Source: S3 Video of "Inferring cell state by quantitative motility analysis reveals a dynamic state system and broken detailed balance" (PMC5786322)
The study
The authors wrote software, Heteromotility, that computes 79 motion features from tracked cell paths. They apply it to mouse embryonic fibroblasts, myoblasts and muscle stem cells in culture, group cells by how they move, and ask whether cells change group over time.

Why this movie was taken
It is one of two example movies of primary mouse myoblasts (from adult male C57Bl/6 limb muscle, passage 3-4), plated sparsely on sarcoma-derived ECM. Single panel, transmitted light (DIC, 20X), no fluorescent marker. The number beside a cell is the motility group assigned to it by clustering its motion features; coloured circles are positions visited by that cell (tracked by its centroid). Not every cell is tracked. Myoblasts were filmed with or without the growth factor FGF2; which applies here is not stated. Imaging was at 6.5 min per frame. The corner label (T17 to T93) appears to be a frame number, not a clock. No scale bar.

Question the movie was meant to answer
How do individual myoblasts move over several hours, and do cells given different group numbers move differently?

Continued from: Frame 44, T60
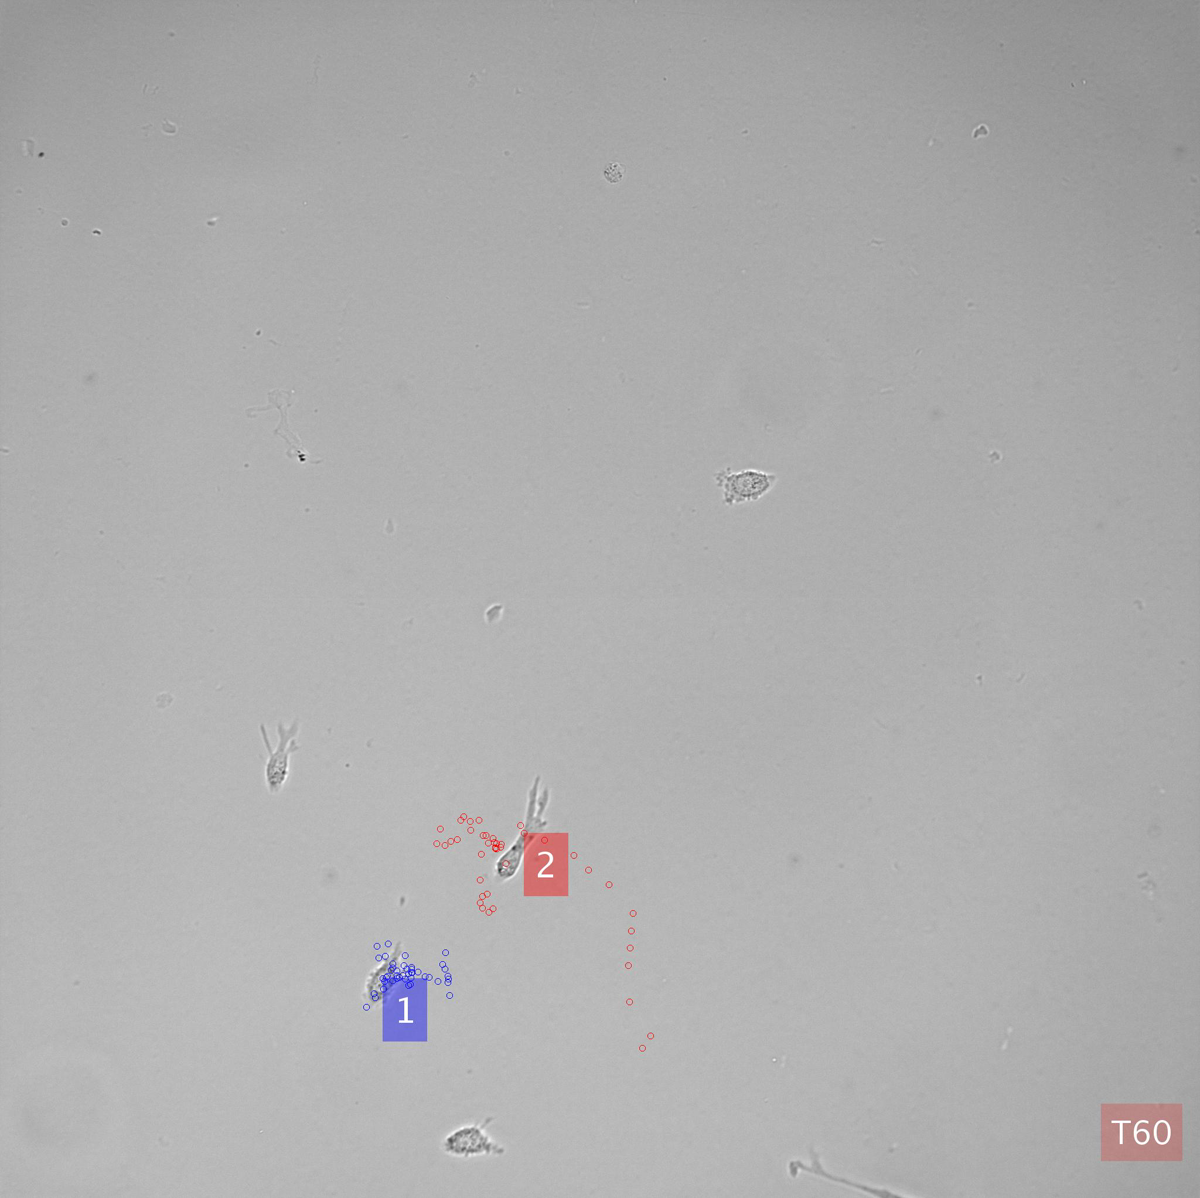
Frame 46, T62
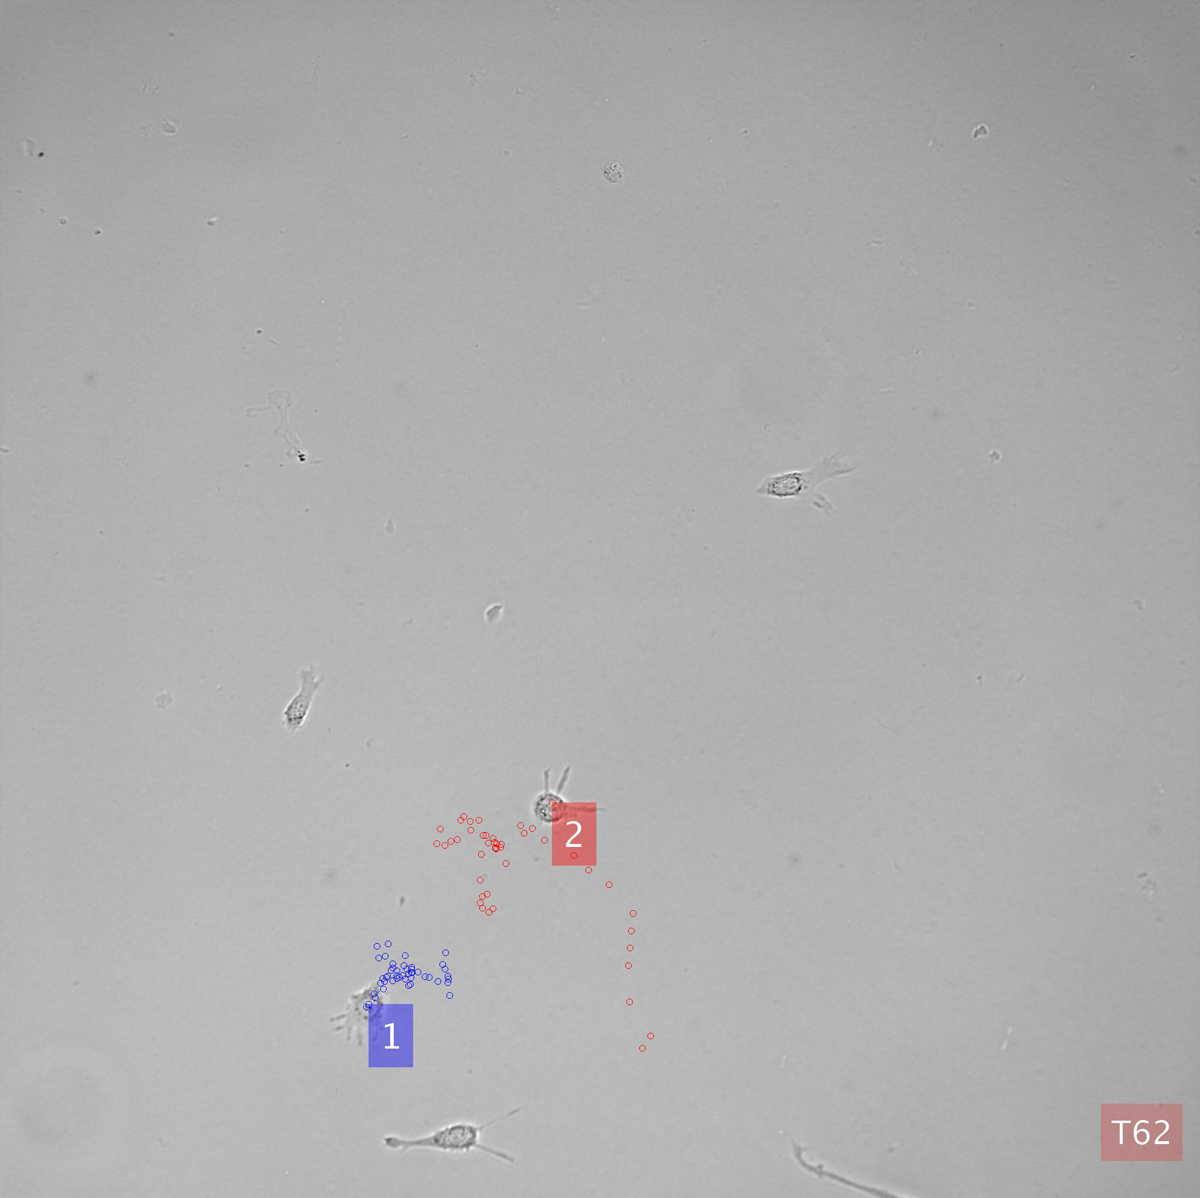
The tracked daughter reels its body up to its anchored front. Over 13 minutes the body moves about two compact-body diameters along its old arm, the larger step first, while the arm's tip hardly advances, so contraction outpaces new protrusion. Its recorded centroid moves less, because at T60 the long arm had already drawn that point forward. It ends round, with two straight spikes where the arm had been and a third to one side. Some may be retraction fibres, others new processes. Mitotic rounding is unlikely only about 2.5 hours after its mother's division.

The sister keeps its heading, moving about one body length despite passing through a compact, many-pointed shape at T61. Its direction therefore outlasts its individual processes, as its mother's did.

The group 1 cell first stays rough and nearly stationary, then fans spikes toward the same free side as at T57 and shifts most of a cell width, back to ground it had already visited. With no neighbour touching it now, contact is not needed to explain that earlier fan.

The untracked myoblast below stretches a bulb-tipped arm opposite two thin processes, with little net travel.

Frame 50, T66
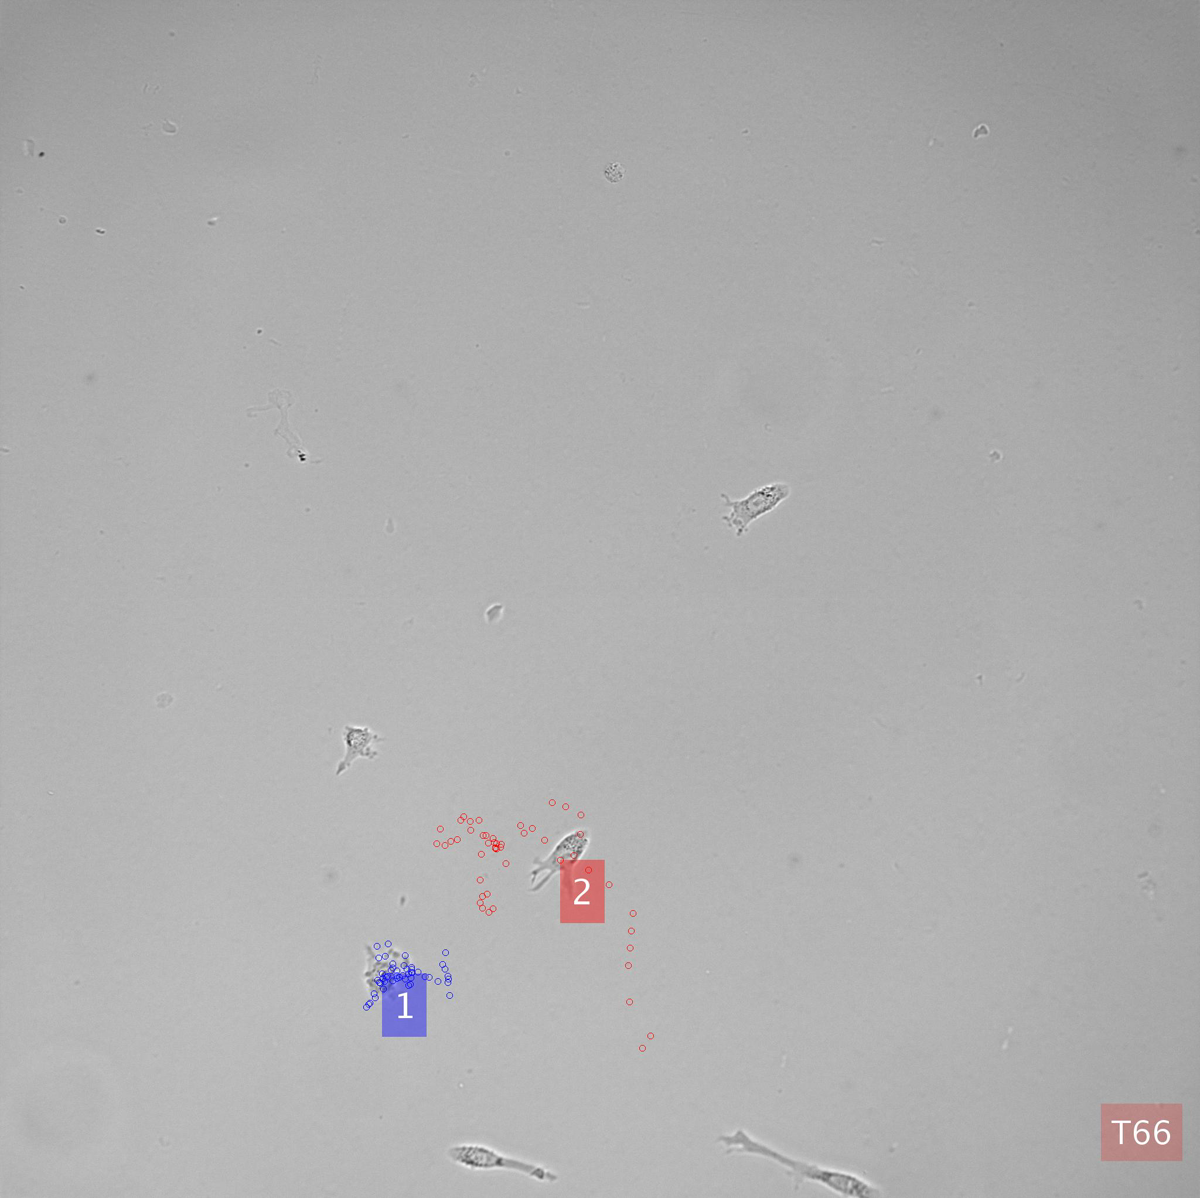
Several myoblasts redirect their polarity within about 26 minutes, with no visible contact. The tracked daughter becomes round and rough at T63, losing the two spikes that had faced forward but keeping the one at its side. It then extends a process on the rear side as well, and by T65 that new front dominates, almost opposite to its previous heading. Its body lengthens and follows for the larger steps, making a U-turn. It respread without dividing, so its rounding was not mitotic, and the old spikes did not mark its next front.

The sister keeps its old front through T63, then switches within one frame to a flared process roughly at right angles to it. Its body follows for about one and a half body lengths, and by T66 its longest process has swung further round, so it turns in stages. This limits my claim that its direction persists. Such unprompted turns also weaken the contact-inhibition reading of its turn at T54. Probably the old front's actin assembly fades and another site takes over.

The group 1 cell becomes a compact oval, then regrows short processes and shifts under one cell diameter back onto its own path. The untracked myoblast below swaps its dominant arm end-for-end with little net travel.

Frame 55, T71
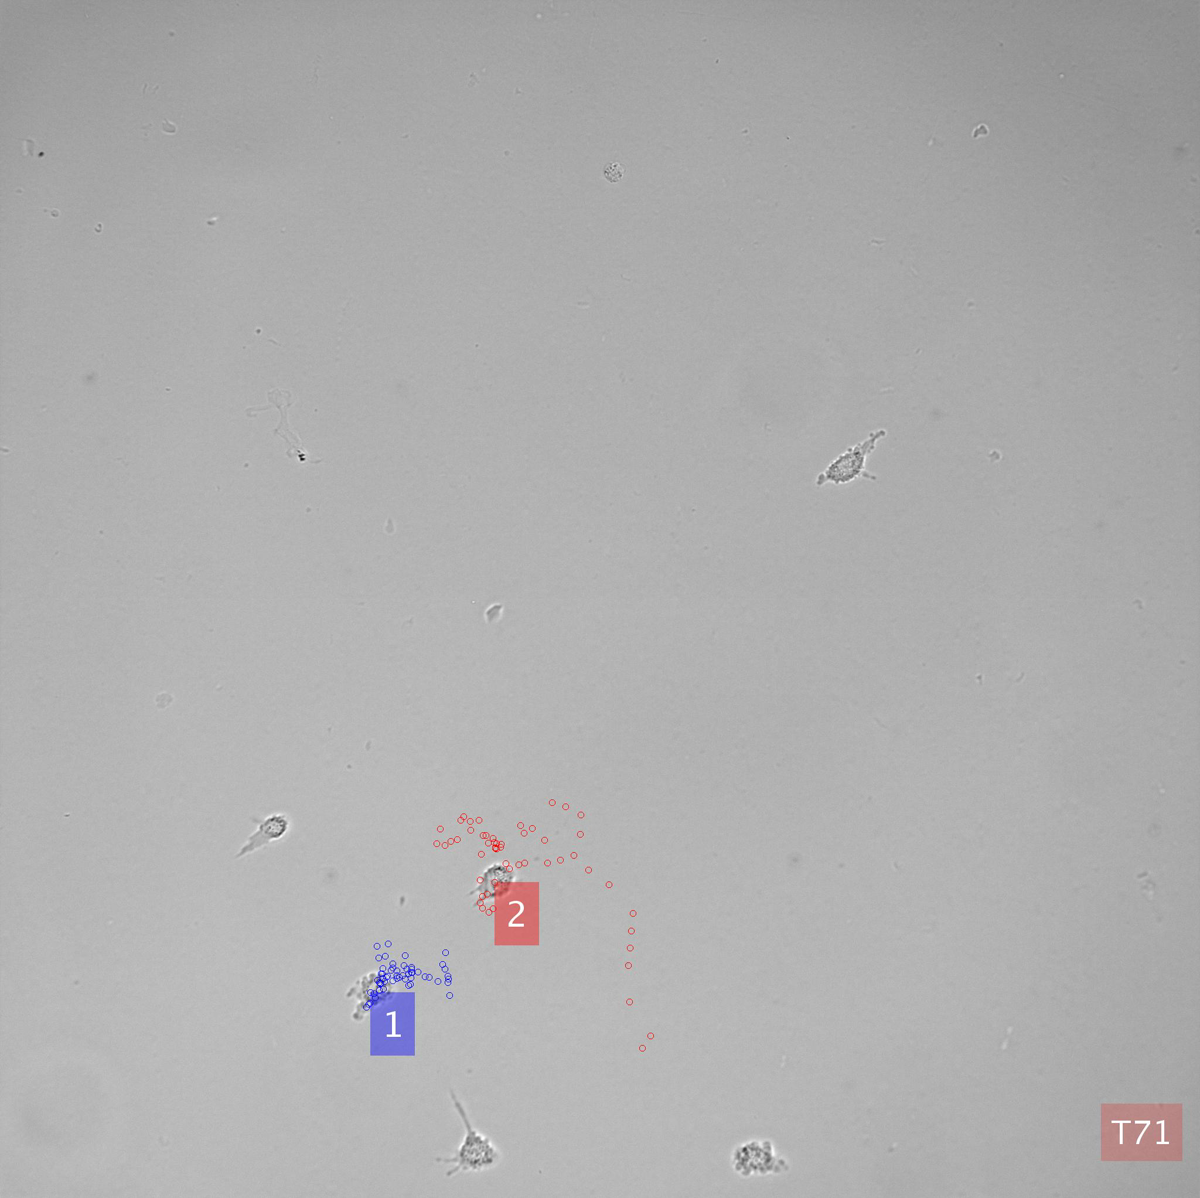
The sister daughter completes its staged turn and makes a sustained run, now nearly opposite to its heading before T63. In about 32 minutes it travels roughly three compact-body lengths, while its front passes from one flared process to a fork and back to a tapering wedge, always on the leading side. Its turn therefore reads as a switch between persistent runs rather than a general loss of direction memory.

The tracked daughter moves about two body diameters in uneven steps. It turns back onto ground near the division site, shortening its leading processes as it becomes compact. The group 1 cell pushes knobbly protrusions ahead but drifts only about half its width, mostly over old positions.

A spindle-shaped myoblast at the lower edge pulls its body along behind a long forked arm whose tip advances ever more slowly. The whole arm then collapses within one frame while the body barely moves, probably because its adhesions failed under tension. The neighbouring untracked myoblast rounds up, then respreads without dividing.

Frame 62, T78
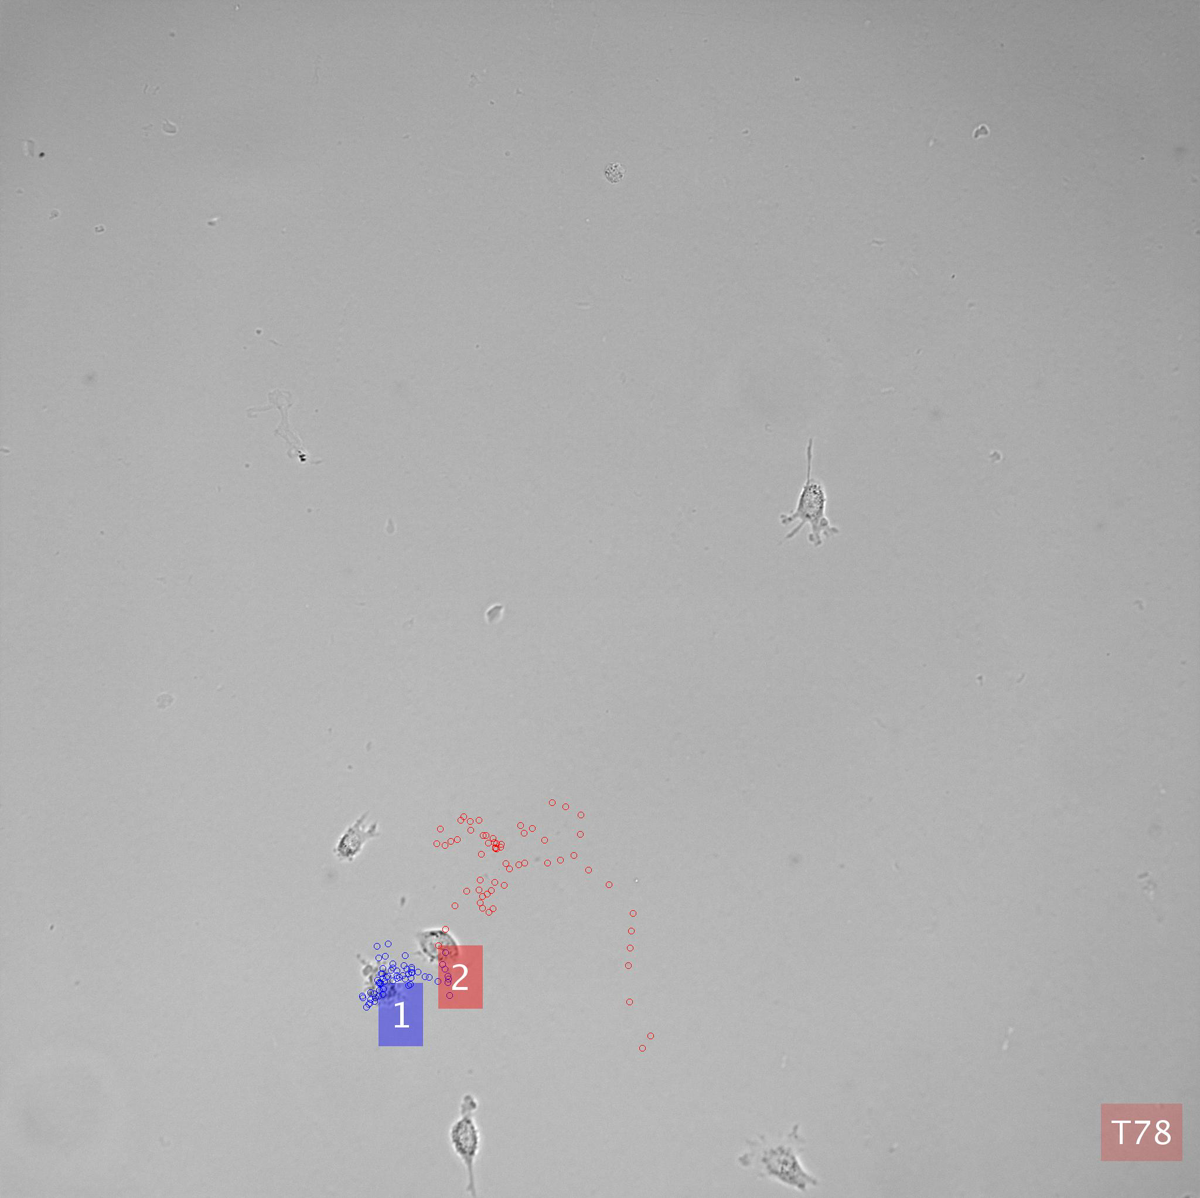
The daughters of the division both change direction again, but in different ways. The sister ends its run by T73, compact with short spikes on several sides. By T75 a long forked process points almost the opposite way, back toward the division site, with a thin tail behind. Its body follows for about three compact-body lengths, passing through another spiky shape at T77, so again direction outlasts individual processes. Runs separated by rapid repolarisation, probably as a fading front loses to a new one, now describe it better than steady persistence.

The tracked daughter dawdles until T73, then extends processes toward the group 1 cell and travels about two body diameters that way. Its largest step comes as it contracts into a smooth oval, consistent with hauling itself over anchored adhesions. It ends very close to the group 1 cell, though contact is not resolved, so their earlier separation left no lasting avoidance.

The group 1 cell builds a long arm by T75, loses it within one frame, and drifts back over its own path. The untracked myoblast below likewise advances toward its arm, then slips back.

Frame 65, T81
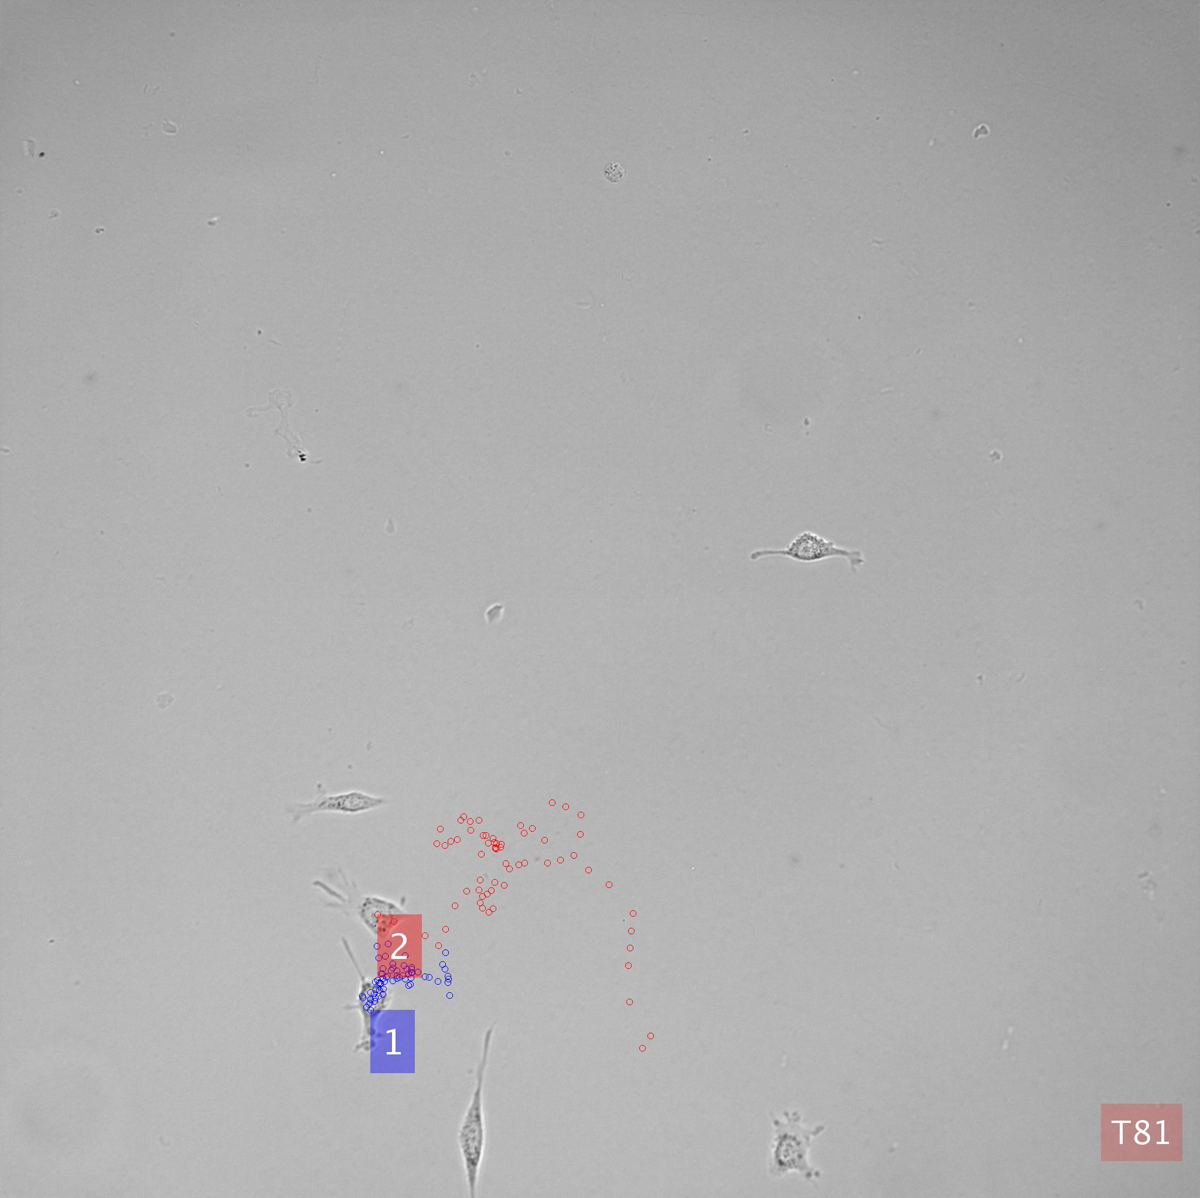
Where a myoblast puts its front again sets its direction, and three cells show different outcomes over about 20 minutes. The tracked daughter leaves its smooth oval shape by extending a long process past the group 1 cell. Its body follows about one and a half body lengths, with the biggest step at T80, and by T81 the front has forked.

The group 1 cell grows from a ruffled clump into a spindle, with a thin process on the daughter's side and a flared arm opposite. It shifts about half a cell width toward that arm. Contact could have favoured the free side, but this also fits its usual shuttling.

A distant untracked myoblast moves ahead of a long tail, then loses the tail by T80. Its two front arms spread into opposite ends, at right angles to its travel, a likely tug-of-war within one front.

The cell I take to be the sister sprouts several processes, then becomes a two-ended spindle, forked away from the division site, ending its approach. The untracked myoblast below stretches a long arm without its body following.

